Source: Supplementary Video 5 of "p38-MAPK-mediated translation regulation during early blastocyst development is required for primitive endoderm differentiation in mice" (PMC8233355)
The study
The authors block p38-MAPK signalling with a drug in cultured mouse blastocysts and examine blastocyst maturation, including the fluid-filled cavity and the cell lineages of the inner cell mass.

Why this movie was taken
It is part of the live recording of blastocysts during the day from embryonic day E3.5 to E4.5. It shows the second set of 16 embryos (F1 C57Bl6 x CBA/W) in the p38-MAPK inhibitor SB220025 (20 µM in KSOM medium with amino acids); DMSO vehicle controls were filmed in separate movies. Greyscale images from a PrimoVision time-lapse system; no fluorescent marker is described. Layout: a 16-well dish, 4 x 4, one embryo per well, with row numbers 1-4 at the left. Images every 10 min; the printed date and clock run from 2/13/20 12:54 PM to 2/14/20 12:14 PM (about 23 h 20 min). No scale bar. Embryos start inside the zona pellucida, the capsule from which blastocysts can hatch.

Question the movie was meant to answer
How do the size and appearance of each embryo behave over this day of culture in the inhibitor, and does this differ between embryos?

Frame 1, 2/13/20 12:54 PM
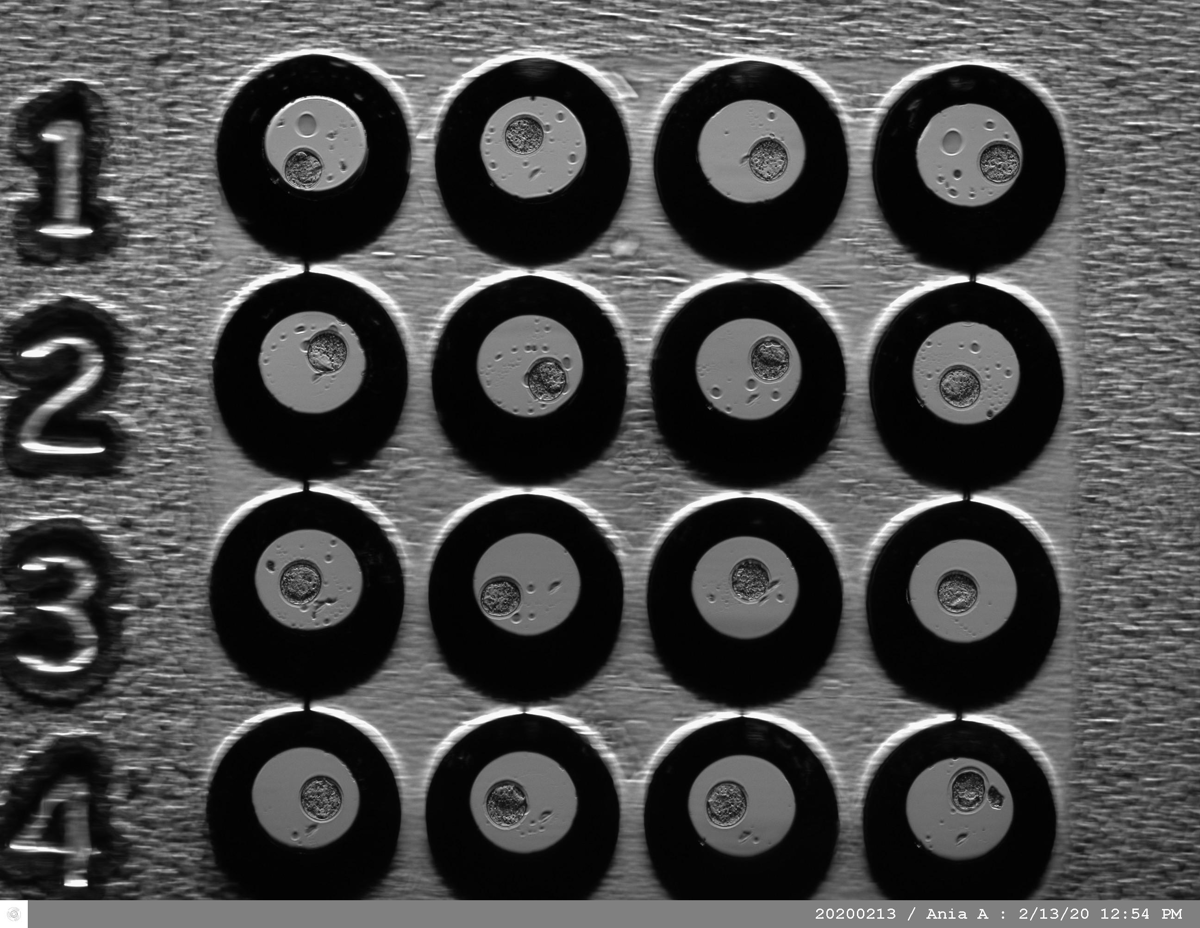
Each well holds one mouse blastocyst at about E3.5: an outer epithelium, the trophectoderm, encloses an inner cell mass and a fluid-filled cavity, all inside the zona pellucida. In mouse embryos generally, trophectoderm cells use Na+/K+-ATPase on their basolateral membranes to move sodium inward. Water follows, partly through aquaporins, and tight junctions hold it in. Rising pressure then stretches the epithelium and thins the zona, while the inner cell mass sorts into epiblast and primitive endoderm. Earlier work links p38-MAPK to cavity expansion and tight-junction sealing (PMC3617173) and to primitive endoderm formation (PMC5043583). SB220025 therefore tests whether the cavity can keep growing without normal p38 activity; lineage identity cannot be read here, because nothing is labelled.

At the start all 16 embryos are inside their zonae, none visibly hatching, and most nearly fill the capsule. Some already hold a visible cavity: row 2's third has a smooth, pale space beside a coarse, denser mass, probably the inner cell mass, and row 2's first and row 4's last show smaller smooth regions. The others look coarse throughout, though cells above and below could hide a cavity. Row 4's last embryo is pinched in at its sides within a wider gap, suggesting less expansion or a temporary collapse. This single frame cannot yet show any drug effect.

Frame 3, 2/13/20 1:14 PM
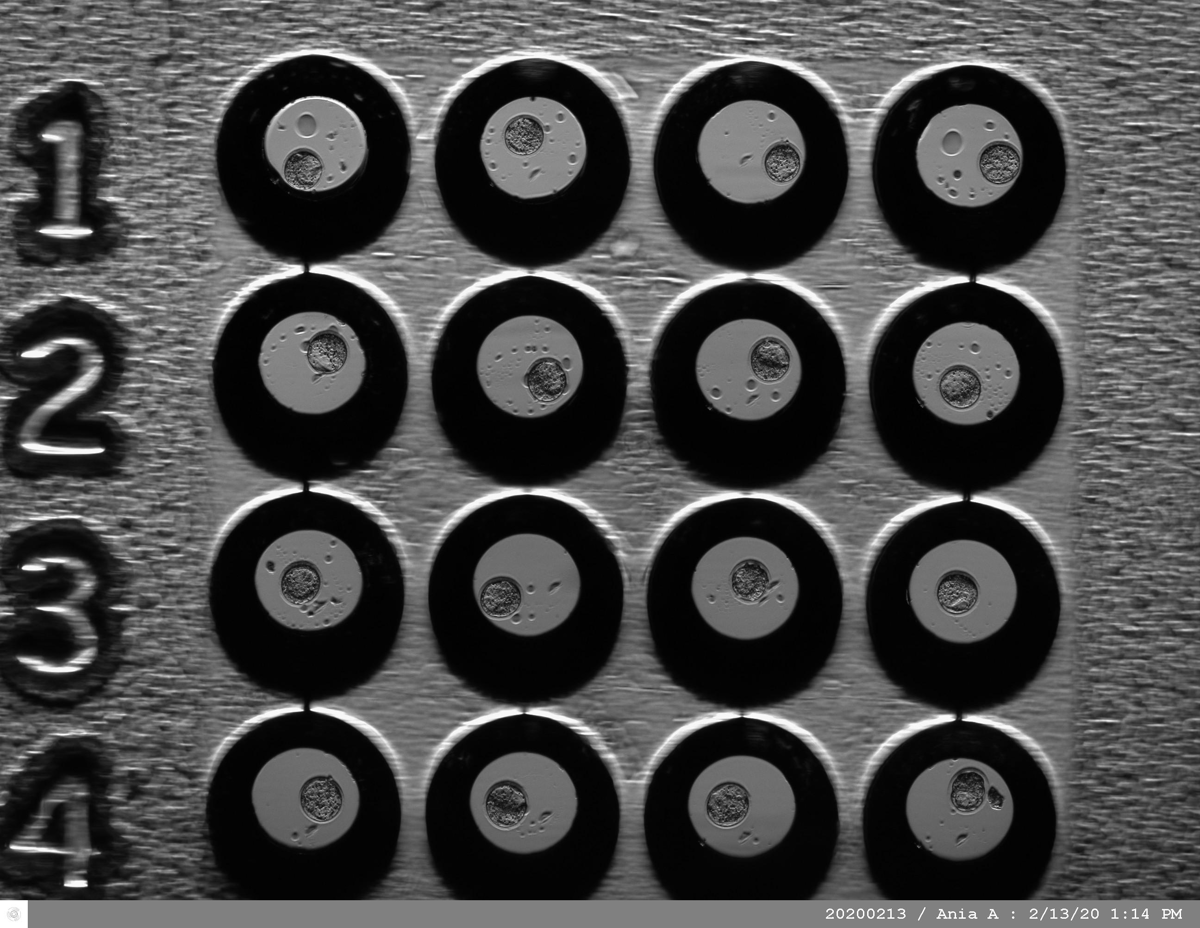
The blastocysts hold their volume over these 20 minutes. None visibly swells, collapses or begins to hatch, and the last embryo in row 4 still sits in a wide perivitelline gap. The third embryo in row 1 ends nearer the wall of its well at about the same diameter; a zona-enclosed embryo cannot crawl, so it was probably carried by medium currents or settling.

This steadiness says little about p38-MAPK. In mouse blastocysts generally, the cavity fills over hours as the trophectoderm pumps ions and water follows, so 20 minutes of filling could fall below what this resolution shows. Sudden leakage through the epithelium can shrink an embryo within minutes, and no such collapse is evident here. A stable outline could therefore mean slow filling or a balance of inflow and leakage, and the images cannot separate these yet.

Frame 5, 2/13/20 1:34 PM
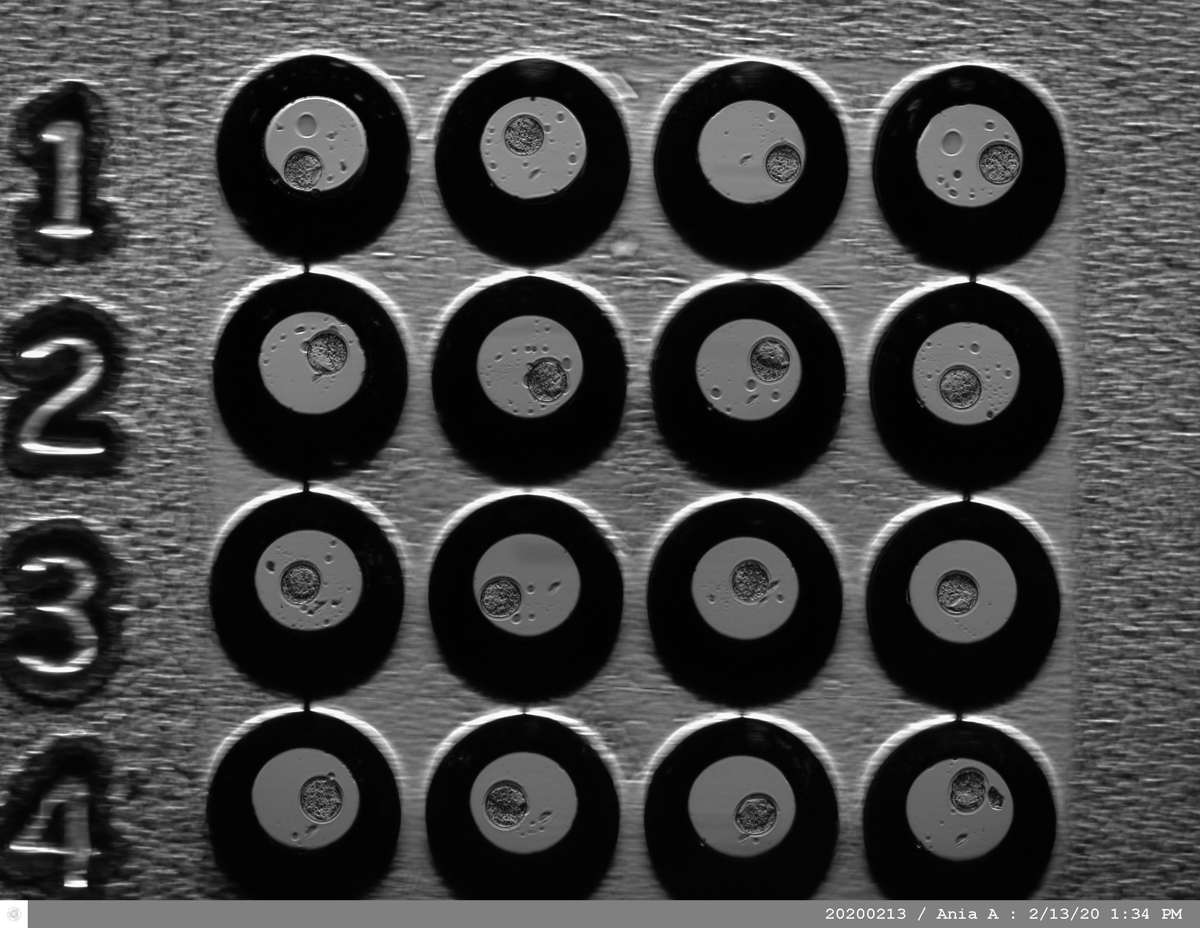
Most of the blastocysts still hold their volume 40 minutes into the recording, with no clear swelling, full collapse or hatching. The third embryo in row 4 is carried across its well within the last 10 minutes, zona and all, and its granular pattern looks different afterwards. It probably rolled as it was displaced, so its inner cell mass and any cavity may now be seen from another side. The perivitelline gap looks slightly more distinct, but with the new orientation and focus this is not good evidence that the embryo lost fluid.

The last embryo in row 4 looks a little rounder inside its zona. If that persists, the trophectoderm may be refilling a partly collapsed cavity, but the change is close to the resolution limit. So far the embryos stay intact in the inhibitor, and net cavity growth is too small to detect, which does not yet show that p38-MAPK inhibition is slowing it.

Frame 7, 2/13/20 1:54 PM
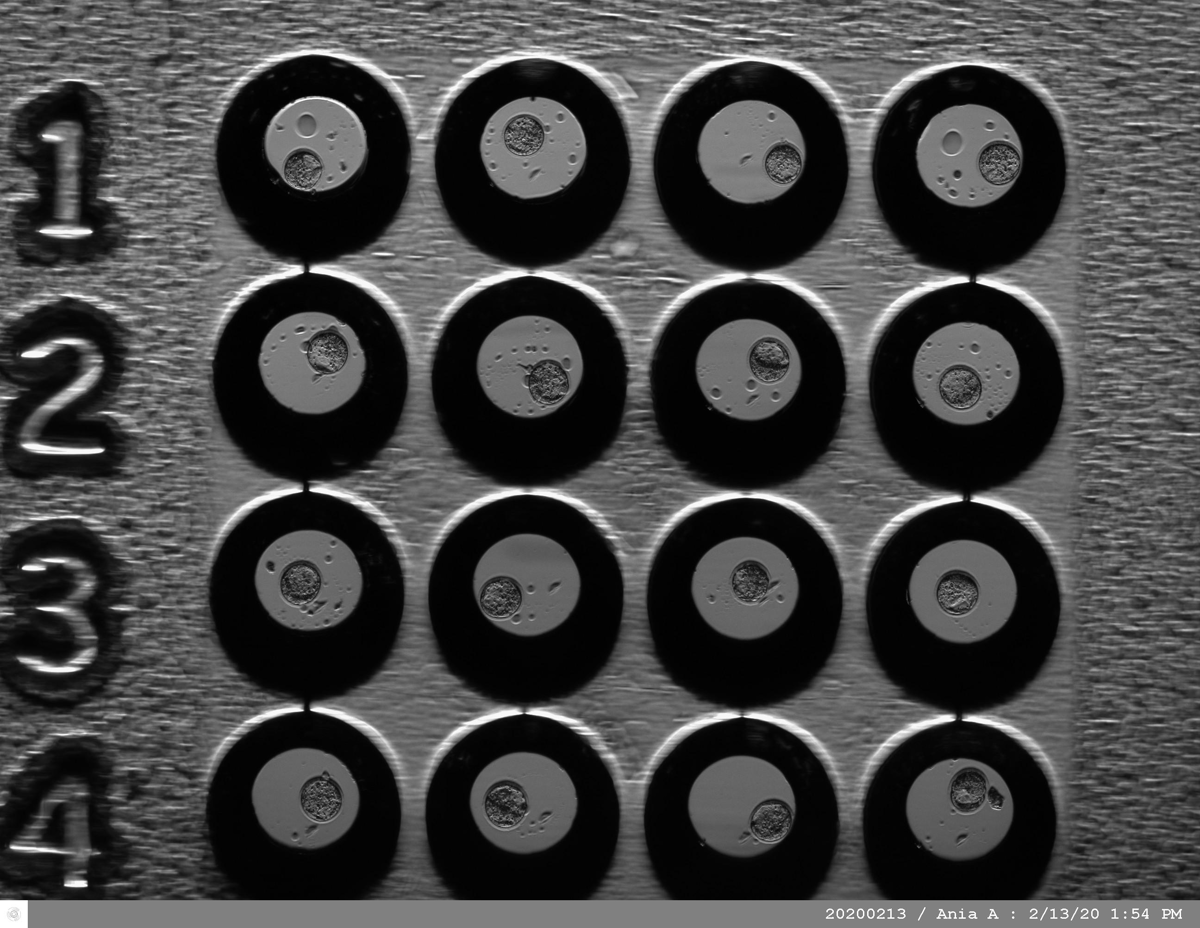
Several blastocysts are slowly taking up fluid. After an hour the last embryos in rows 1 and 2 and the second in rows 1 and 3 are each about 3% wider than at the start, roughly 8-10% in volume, too little to notice between neighbouring images. Inflow across the trophectoderm therefore exceeds leakage in these embryos, and none collapses or hatches. The third embryo in row 4 continues to drift, mostly in the first 10 minutes, and comes to rest near the wall of its well. Its zona stays intact, which fits passive transport with some rolling.

The last embryo in row 4 still sits in a wide perivitelline gap, but a smooth, pale region is visible inside it, probably a small cavity. Row 2's second embryo sends a short pointed process past its zona; this could be trophectoderm squeezing through a zona opening, or an attached fragment. An hour of filling shows that the inhibitor does not stop the pump outright, but not whether it slows it.

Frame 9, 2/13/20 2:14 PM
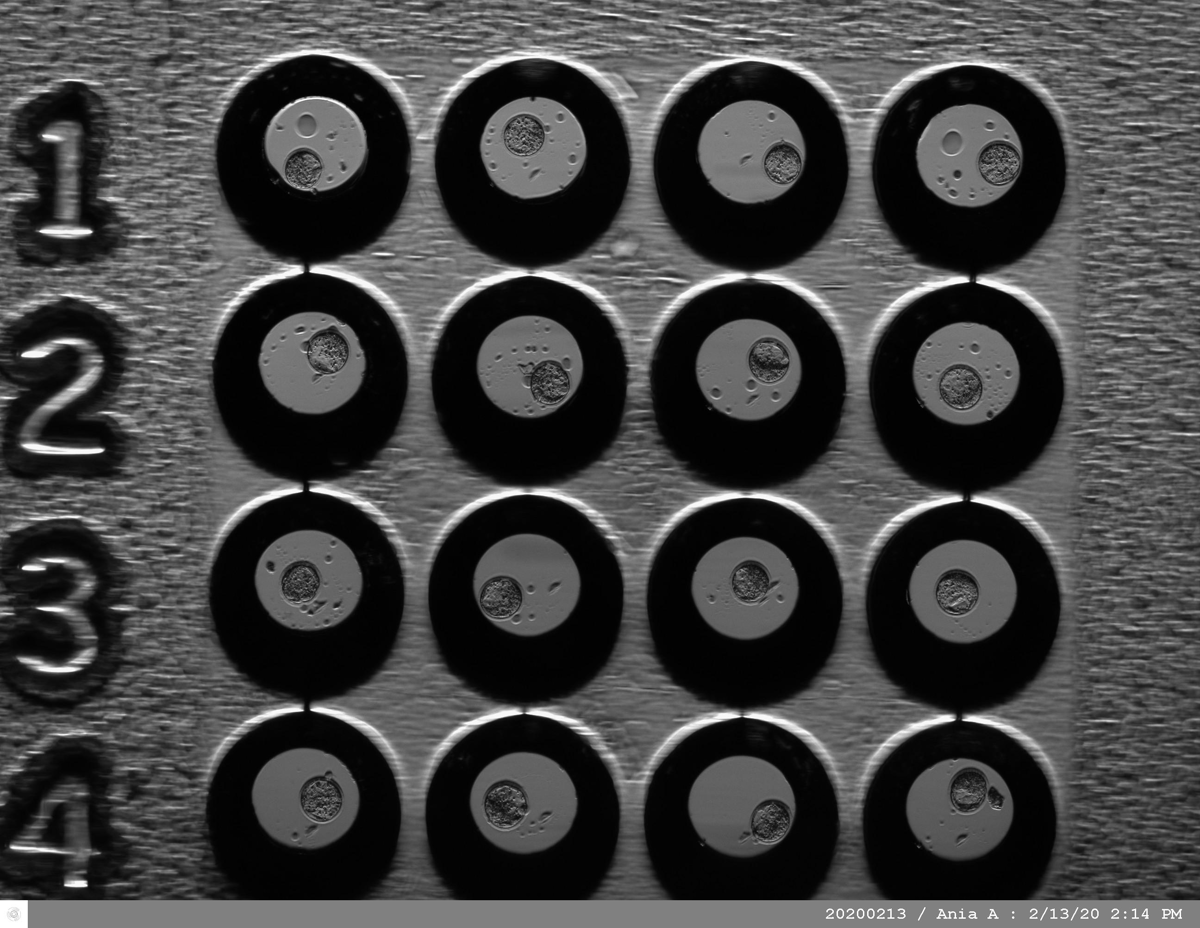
The trophectoderm keeps filling several cavities 80 minutes into the recording. Row 1's second embryo is now about 6% wider than at the start, and the last embryos in rows 1, 2 and 3 are about 3-5% wider. None collapses or begins to hatch. The third embryo in row 4 has stopped drifting and rests near its well wall with its zona intact, which supports the earlier reading of passive displacement.

The last embryo in row 4 is refilling: it rounds up, its pale region enlarges and its perivitelline gap narrows. This favours a recovering, partly collapsed blastocyst over a permanently small one. The process outside row 2's second embryo opens into a small, thin-walled lobe, so it probably contains fluid, as a trophectoderm hernia would. The embryos can thus pump and hold fluid in SB220025, but this short period cannot show whether p38-MAPK inhibition slows expansion.

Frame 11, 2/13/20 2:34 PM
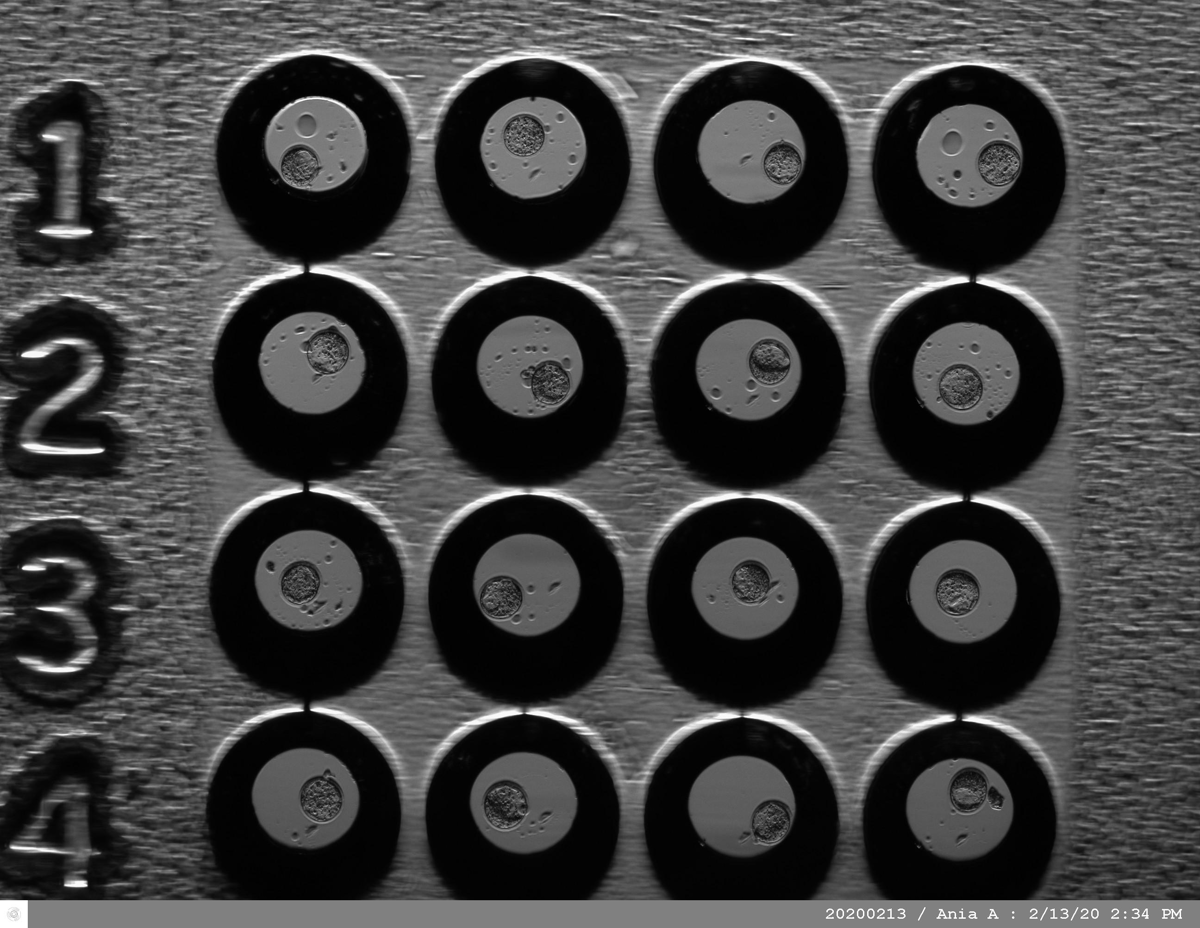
Several blastocysts go on expanding 100 minutes into the recording. Row 3's last embryo is now about 8% wider than at the start, and the last embryos in rows 1 and 2 about 5% wider; none collapses or hatches. The first embryo in row 1 slides a short way along its well wall in the last 10 minutes, with its zona intact and its diameter about the same. Its granular pattern changes with the move, so it probably rolled and now shows different cells in focus.

The last embryo in row 4 has refilled much of its zona, and its smooth cavity now lies beside a coarser cell mass. Its trophectoderm can therefore restore volume within about two hours in the inhibitor. The lobe outside row 2's second embryo rounds up, and a tiny bead appears at the zona of row 2's last embryo, perhaps more trophectoderm forced out by rising pressure. Without vehicle controls, the pace of filling cannot be tied to p38-MAPK.

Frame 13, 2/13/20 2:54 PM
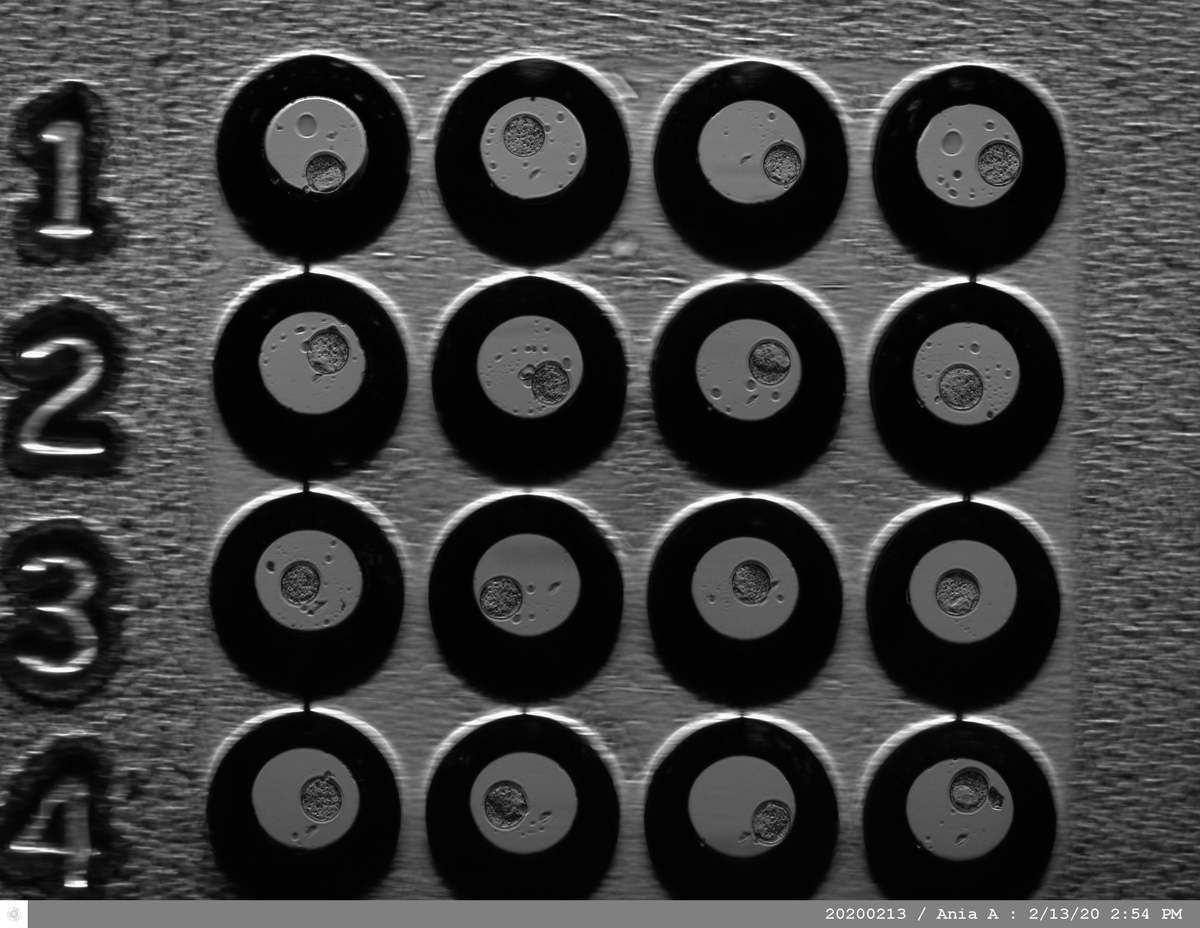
Slow filling has become clear two hours into the recording. Compared with the start, row 3's last embryo is about 11% wider, row 2's last about 7% and row 1's second about 6%, so their trophectoderm is pumping fluid in faster than it leaks. Row 4's last embryo now nearly fills its zona, with a broad pale cavity, which completes its recovery from the earlier contracted state. No embryo collapses or hatches.

The first embryo in row 1 keeps sliding along its well wall, with its zona intact and its diameter about the same. As it moves, a smooth, pale region comes into view beside coarser cells. It probably rolled enough to show its cavity from a new side, since its outline does not grow, so orientation could hide a cavity in other embryos too. The lobe outside row 2's second embryo has become a rounded vesicle, as fluid-filled herniated trophectoderm would. No drug-specific response can be identified yet.

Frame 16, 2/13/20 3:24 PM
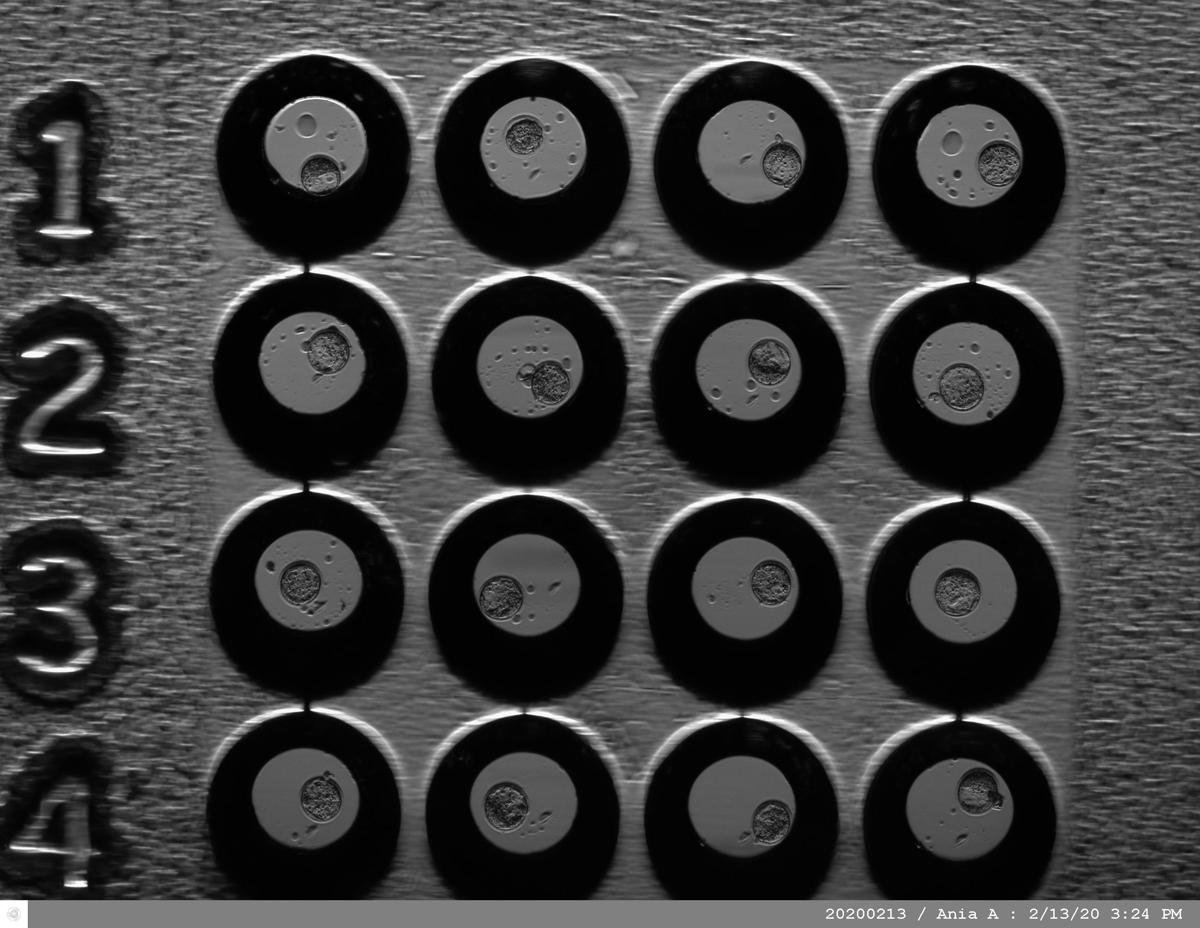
The second embryo in row 1 contracts away from its zona, the first clear volume loss in the recording. After swelling slowly for two hours, it begins to draw back on one side by 3:04 PM, is a smaller, compact mass inside a wide perivitelline gap by 3:14 PM, and has not refilled by 3:24 PM. The zona remains visible around it, so the embryo itself shrank. Loss within about 20 minutes, against hours of filling, fits fluid escaping through a breach in the trophectoderm better than slowed pumping. It also implies that this embryo held a cavity, although none stood out.

In mouse blastocysts generally, such collapses occur without drug, when junctions give way under pressure, sometimes during trophectoderm cell division. One collapse therefore cannot be assigned to p38-MAPK inhibition; the rate of refilling will be more informative.

The third embryo in row 3 and the last in row 4 shift within their wells, probably passively and with some rolling. The last embryos in rows 2 and 3 continue to expand slowly.

